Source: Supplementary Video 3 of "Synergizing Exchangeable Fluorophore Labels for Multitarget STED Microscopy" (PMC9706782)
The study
The authors work with fluorescent labels that bind their targets only transiently and are exchanged with dye in the surrounding solution, and test them for super-resolution STED microscopy of several structures in single human U2OS cells.

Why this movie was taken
It tests two such membrane-permeable labels together in living cells. The U2OS cells carry vimentin fused to HaloTag7; no other treatment is described. Blue/cyan is Nile Red (500 nM), a hydrophobic dye labelling the endomembrane system; orange is JF635-S5 (500 nM), an exchangeable HaloTag ligand labelling vimentin. Both dyes were added to the live-cell imaging solution. The channels were recorded simultaneously (561 and 640 nm excitation, 775 nm depletion) and are overlaid in a single panel. 30 consecutive STED frames, 17 s per frame, about 8 min in total; no clock is printed. The scale bar is unlabelled; it is 2 µm in the matching figure and probably the same here.

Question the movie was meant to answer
How do the labelled membranes and vimentin look in a living cell, and what, if anything, changes in their shape, position or brightness during the recording?

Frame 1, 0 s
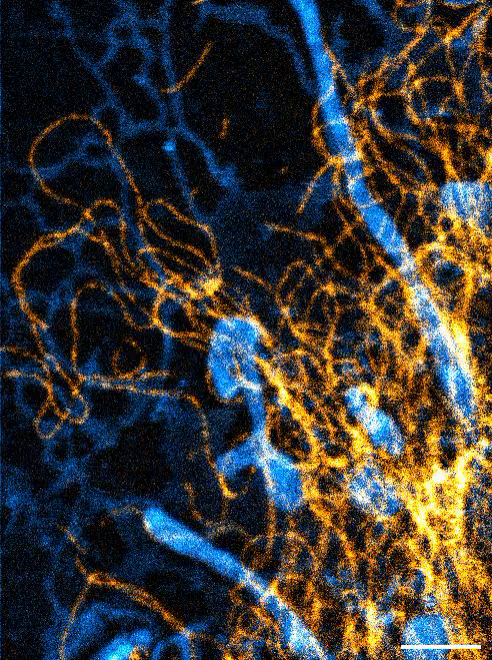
This is a thin region of a living U2OS cell where the vimentin cytoskeleton interweaves with membrane organelles. Vimentin assembles into flexible, non-polar filaments about 10 nm wide, which in other cells bundle, bear strain, help position organelles and are carried along microtubules by motors. Here JF635-S5 reports them through HaloTag7: they form a dense meshwork on one side, probably toward the cell centre, and thin out on the other into single strands or fine bundles that curl into loops. Such slack curves suggest these filaments are not under strong tension.

Nile Red partitions into lipid, so organelles are identified by shape. The faint polygonal network with three-way junctions and small sheet-like patches is most likely peripheral ER. The brighter bodies, roughly 0.5 to just over 1 µm wide if the bar is 2 µm, are probably mitochondria: some long and smooth, one branched with swollen ends. Vimentin runs alongside and across several of them, but overlap in projection does not prove attachment.

ER and mitochondria normally remodel within seconds to minutes, whereas vimentin exchanges subunits slowly and mostly bends or is transported. Because both dyes are replenished from solution, the movie can test whether these motions can be followed through repeated STED exposure. One frame cannot yet show movement or stress.

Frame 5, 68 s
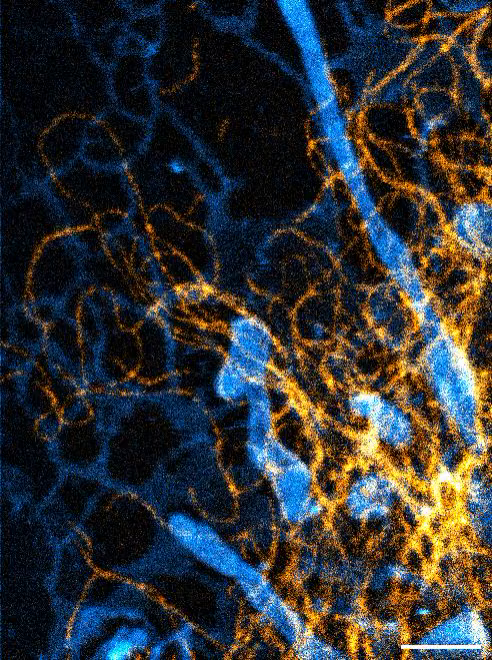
The branched mitochondrion is remodelling while the vimentin around it largely keeps its layout. Its lower side branch rounds up by 34 s, shortens to a stub by 51 s and is gone at 68 s, leaving a single tapered body. No detached fragment appears, so the branch was probably drawn back into the main tube rather than cut off, although tilting out of the focal plane could look similar. A small Nile Red-rich spot, perhaps a lipid droplet or vesicle, appears beside its lower end at 34 s and touches it by 51–68 s. The long mitochondrion beside the dense meshwork develops a bulge, and the mitochondrion below the branched one draws its tip inward by about 0.7 µm, if the bar is 2 µm.

ER tubules rearrange faster, shifting junctions and redrawing polygons, as expected of a network pulled by motors and joined by membrane fusion.

Peripheral vimentin loops remain recognisable but bend and shift by a few tenths of a micrometre, and the bundle above the branched mitochondrion rearranges into an arch, suggesting flexing or transport rather than disassembly. These outer strands lose roughly 40% of their signal; the ER around them also dims, so bleaching, incomplete dye replenishment or defocus could all contribute.

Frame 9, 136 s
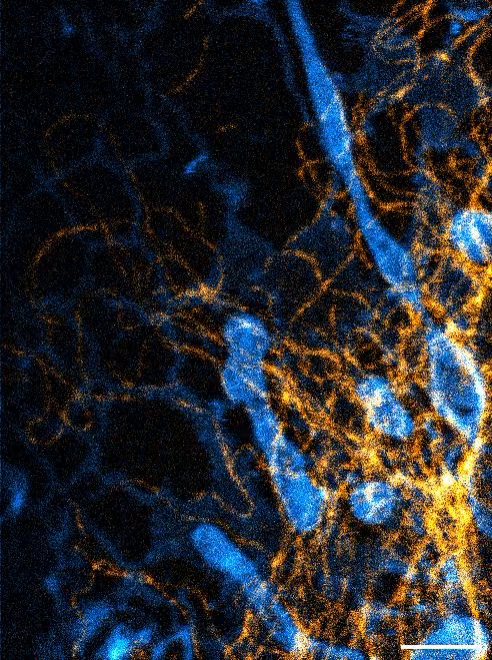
The mitochondria are changing from smooth tubes towards beaded and rounded forms. The long one develops swellings separated by narrow necks. By 102 s its lower bulge has widened and gained a Nile Red-rich rim around a dim interior, joined to the upper tube by 136 s only by a thin neck, if at all. Matrix swelling with displaced cristae could produce this, as could a tube curling into a ring. Beading can precede fission, but no clean separation is resolved. In COS-7 cells, a phototoxic membrane dye caused visible mitochondrial swelling after about 10 STED frames (PMC9907107), so photodamage is plausible, though there is no unexposed control here. The formerly branched mitochondrion straightens and its side lobe flattens against the main body by 119 s, with a slight bulge left at 136 s.

The system is also being drawn inward. Since 0 s the outer part of the vimentin meshwork beside the long mitochondrion has slid about 0.8 µm toward the dense region, and the mitochondrion below continues inward, while the bright vimentin node has moved far less. Such convergence cannot be stage drift; actomyosin flow or motor transport might drive it.

Outer vimentin loops dim further but largely keep their shapes, which favours signal loss over disassembly. ER dims there too, so defocus may contribute. Strands gather into a bundle at the node.

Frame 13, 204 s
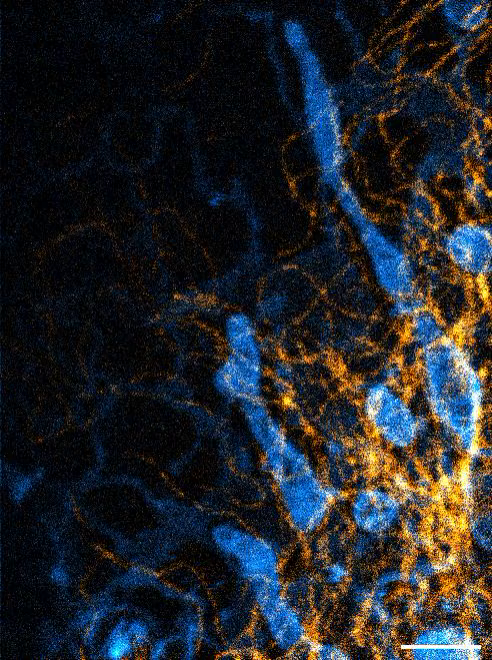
The long mitochondrion has probably divided near its outer end. It thins up to 187 s, when a neck only about 0.3 µm wide lies inside the field with a broader stretch beyond it; at 204 s it ends in a blunt tip close to that neck and nothing remains beyond. Fission with the outer part pulling away fits best, although rapid retraction or that stretch leaving focus could look similar. Its swollen lower segment keeps a Nile Red-rich rim and a dimmer interior whose dark patches shift, which suggests internal membranes rearranging rather than a fixed ring.

The formerly branched mitochondrion pushes its side lobe out again. Its lower end becomes angular, with a corner that meets the Nile Red-rich spot and points along a vimentin strand; a tether is possible but unproven. The neighbour below thickens, bends and draws its tip inward about another half micrometre, and the vimentin meshwork beside the long mitochondrion keeps sliding in the same general direction, so organelles and filaments are still converging.

The outer vimentin loops nearly vanish as ER dims there too, while the dense meshwork stays bright but grainier, its node bundle spreading. Local defocus or signal loss still explains this better than disassembly.

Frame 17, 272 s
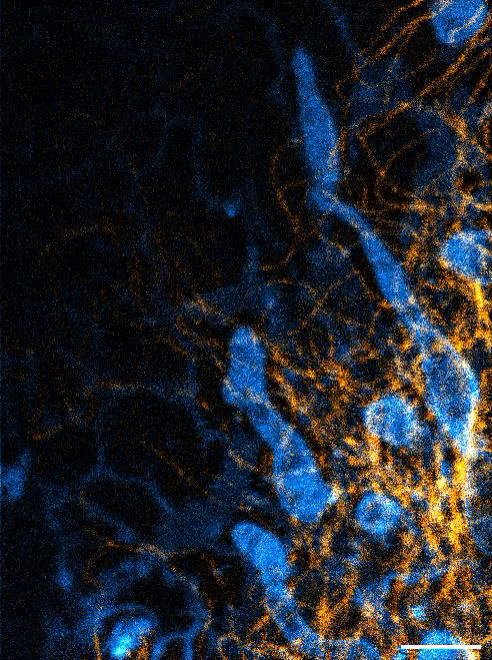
The outer part of the long mitochondrion is being carried inward and the tube is buckling. Its outer tip moves inward by roughly 0.8 µm, if the bar is 2 µm, and a kink that sharpens at its narrow neck from 238 s moves with it by about 0.6 µm. The stretch from tip to kink therefore slides almost as a unit, at close to 4 µm long, instead of shortening much. Vimentin strands beside it slide the same general way by about half a micrometre, so shared inward flow or motor transport explains the movement better than retraction of this tube alone. With the lower segment moving less near the node, compression along the tube probably makes the kink. Its once-thin joint to the swollen lower segment is broad and continuous at 272 s, so that constriction was not a completed fission.

Other mitochondria keep rounding: the small oval one indents at 221 s and is nearly circular by 272 s, while its round neighbour gains a clearer dim centre, consistent with swelling or displaced inner membranes. The formerly branched one widens at its lower end; its corner stays beside a bright spot on the vimentin strand, which makes local contact more plausible but still unproven.

Outer vimentin and ER fade further. The inner vimentin meshwork is rearranging, not collapsing.

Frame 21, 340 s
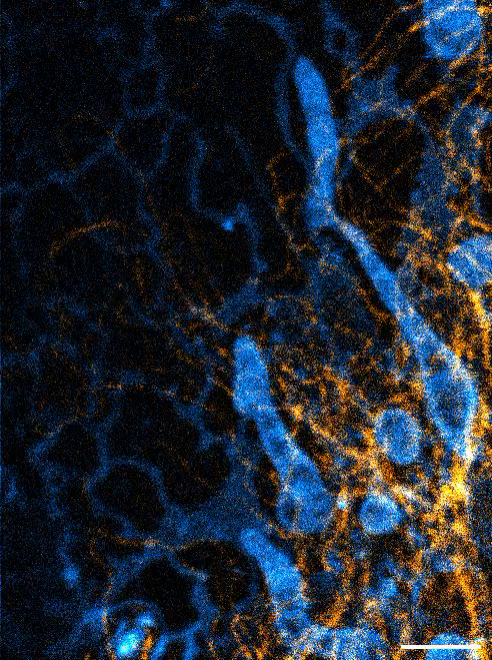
The peripheral ER is still largely intact: its tubules and three-way junctions reappear across the thin region from 289 s and form clear polygons by 340 s. Such a rapid, widespread return fits refocusing better than regrowth, so part of the earlier fading was probably defocus. Outer vimentin hardly recovers when the ER returns, which points to real loss of JF635-S5 signal there as well.

The formerly branched mitochondrion's corner is drawn to a point beside the bright spot until 306 s, then rounds off by 323 s, leaving the Nile Red-rich spot separate. A contact that was pulled and released fits this. The spot was already beside this end at 34 s, so a vesicle newly budding from the corner is unlikely. Dim pockets open within its lower half, consistent with swelling or displaced cristae.

The long mitochondrion's tip slows to about 0.15 µm over this interval, while its lower neck widens into a continuous taper, further evidence against fission there. The vimentin meshwork beside it still slides inward. Strands between the mitochondria straighten towards the node around 306 s, then shift again, so the meshwork is still rearranging.

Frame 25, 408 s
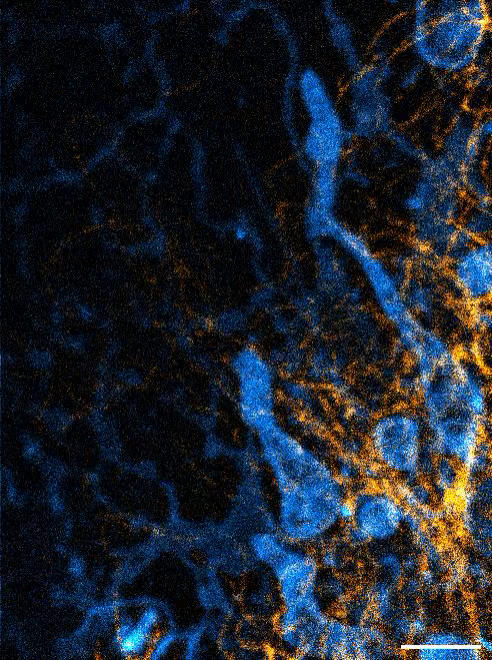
The peripheral ER network begins to break up while mitochondria keep swelling. Polygons closed at 340 s lose sides from 357 s, and by 408 s much of the thin region holds short tubule pieces and blobs. One long tubule stays continuous and in focus beside the broken ones, so defocus alone is unlikely; real fragmentation is probable, though some tubules may have left the focal plane. Raised cytosolic calcium has been reported to fragment ER in non-neuronal cells (PMC2668765), but nothing here reports calcium.

The formerly branched mitochondrion becomes flask-shaped: it broadens below a distinct waist, and its dim pockets change place and partly fill in, so they are probably shifting internal membranes or swollen matrix rather than fixed holes. The body near the upper edge of the dense meshwork also rounds up, with a Nile Red-rich rim and dimmer interior. The long mitochondrion's tip moves about 0.4 µm further inward, and its lower segment keeps its end by the node while dim pockets band its interior from 374 s; folding or early partitioning could explain this.

The bright spot stays put while the flask's side bulges back towards it, so a persistent contact site remains possible.

Vimentin strands align towards the node from 357 s and arch over the round mitochondrion by 374 s. The small oval mitochondrion becomes angular among them, perhaps through crowding.

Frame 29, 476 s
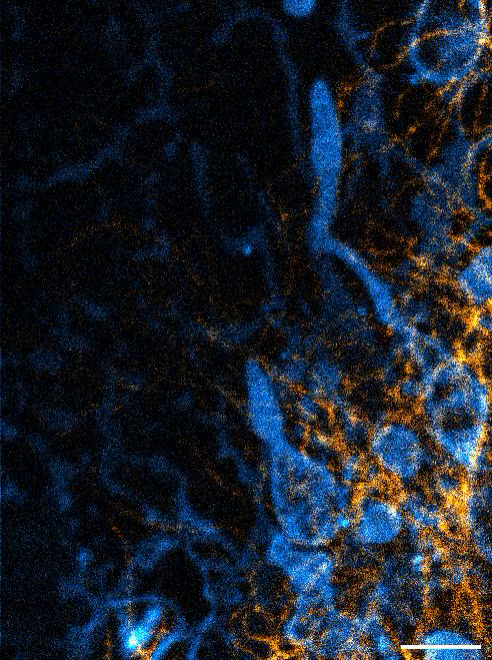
The mitochondria keep swelling and reorganising inside, but none visibly divides. In the long one's lower segment, the dim pockets grow into two cavities by 442–459 s, split by a Nile Red-rich bridge. This fits displaced or clustered cristae in a swollen matrix, though a folded tube could look similar. The tube leading into it narrows again to a thin link by 476 s but stays continuous. Its outer part smooths into a spindle and moves inward by almost another 0.4 µm. From 442 s a second blunt mitochondrial end enters at the upper edge, following nearly the same path about 1.7 µm behind. This may be the far side of the earlier break, which would support fission, though it could be another mitochondrion.

The flask broadens by roughly a quarter across its middle and grows mottled inside, while its base comes up against the neighbour below. A dark seam persists along most of that border, so fusion is not shown. The bright spot stays at its flank, and the angular small mitochondrion rounds again, arguing against fixed compression by vimentin.

Peripheral ER fragments further: a tubule that still ran unbroken to the bright ER-associated spot comes apart from 425 s, leaving segments and beads beside one persistent tubule. Vimentin strands aligned at 425–442 s become a coarser, less ordered mesh, yet still enclose the organelles. Progressive photodamage remains plausible, but untested.

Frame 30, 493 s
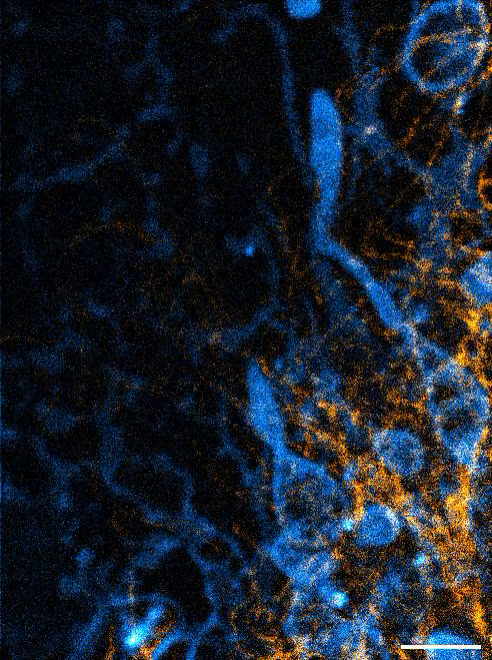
The flask-shaped mitochondrion reorganises abruptly in this last 17 s. Its lower half goes from mottled to a dim interior bordered by a Nile Red-rich wall, continuous with the upper spindle, which fits further matrix swelling with cristae pushed aside, though a tilt could contribute. The seam with the neighbour below shortens on its outer side, where the two now look continuous. Fusion is possible, but overlap in projection is not excluded. The small round mitochondrion nearby also dims centrally, and the large rounded body near the upper edge keeps its rim while vimentin strands cross it, probably above or below.

The long mitochondrion's tip moves inward by a further 0.2–0.3 µm, with the second blunt end still behind it; its thin link persists. The bright spot remains beside the flask, and another appears below the neighbour, perhaps a lipid droplet or vesicle entering focus.

Peripheral ER is now mostly short segments and rounded pieces, with one branched tubule still continuous, so the network has lost most of its closed polygons. The inner vimentin mesh persists, dimmer but still enclosing the organelles, so the strongest visible changes are in the membranes: swollen mitochondria and broken-up ER.

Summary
Vimentin forms a flexible scaffold around membrane organelles that remodel faster. At 0 s, a dense inner vimentin mesh thins into slack peripheral loops among ER tubules and mostly tubular mitochondria. By 68 s, one mitochondrion has lost its side branch, probably by reabsorption. From 102 s, mitochondria bead and swell. The long mitochondrion thins at a neck and ends in a blunt tip at 204 s, probably after fission; a second blunt end on nearly the same path enters from 442 s. Its tip then moves inward by about 2 µm (2 µm bar assumed), but the stretch outside the kink stays close to 4 µm long, so it is carried inward while the tube buckles. By 408–493 s, mitochondria are broader, with Nile Red-rich rims and dim interiors, suggesting matrix swelling and displaced cristae.

ER tubules rearrange at first, fade from about 85 s with probable defocus and return as polygons by 340 s. From 357 s the network breaks into segments and beads, while one tubule nearby stays continuous. Vimentin and organelles converge on the dense region throughout. Inner strands bundle, align toward a node and loosen, yet still enclose the organelles at 493 s.

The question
Largely answered for this one region. The 0 s frame clearly shows vimentin as single strands or fine bundles in a loop-and-mesh network, woven among ER polygons and mitochondria. Shape changes are clearest in the membranes: branch loss (34–68 s), beading and swelling (from 102 s), probable fission (187–204 s) and ER break-up (from 357 s). In position, vimentin and organelles move inward together. In brightness, inner vimentin falls to about half by 493 s while Nile Red there stays about constant, and outer vimentin hardly recovers when ER returns by 340 s; bleaching or incomplete dye exchange therefore contributes, besides defocus and movement. Faint loops can still be followed late, without clear disassembly. The movie cannot establish the cause of swelling, true contacts or fusion: it shows one region, one focal plane and no unexposed control.

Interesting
1. Mitochondria swell and become rim-bright, then the ER breaks up. Light or dye stress could explain both: in COS-7 cells a phototoxic dye caused mitochondrial swelling after about 10 STED frames (PMC9907107), and raised calcium has been reported to fragment ER (PMC2668765). Swelling: high confidence; ER fragmentation: moderate, since tubules can leave focus; cause: low. Vary the light dose and each dye, compare with unexposed cells, and track membrane potential, calcium and ER luminal continuity.

2. The system converges inward. By 493 s the vimentin mesh beside the outer part of the long mitochondrion has slid nearly 3 µm, the tip of the mitochondrion below the flask and a bright ER-associated spot about 3 µm, and outer vimentin loops about 0.8 µm, from different sides, while the node moves about 0.5 µm. Stage drift cannot do this. Actomyosin arcs flow centripetally in other cells (PMC4714978); motor transport or cell retraction are alternatives. Movement: high confidence; cause: low. Add plasma membrane, actin and microtubule markers and inhibit dynein or myosin II.

3. A Nile Red-rich spot stays beside the formerly branched mitochondrion from 34 s; the mitochondrion's corner is drawn out to it until 306 s and lets go by 323 s. It may be a lipid droplet or vesicle at a contact site. Low to moderate confidence. Use a droplet marker, split contact reporters and 3D or correlative electron microscopy.

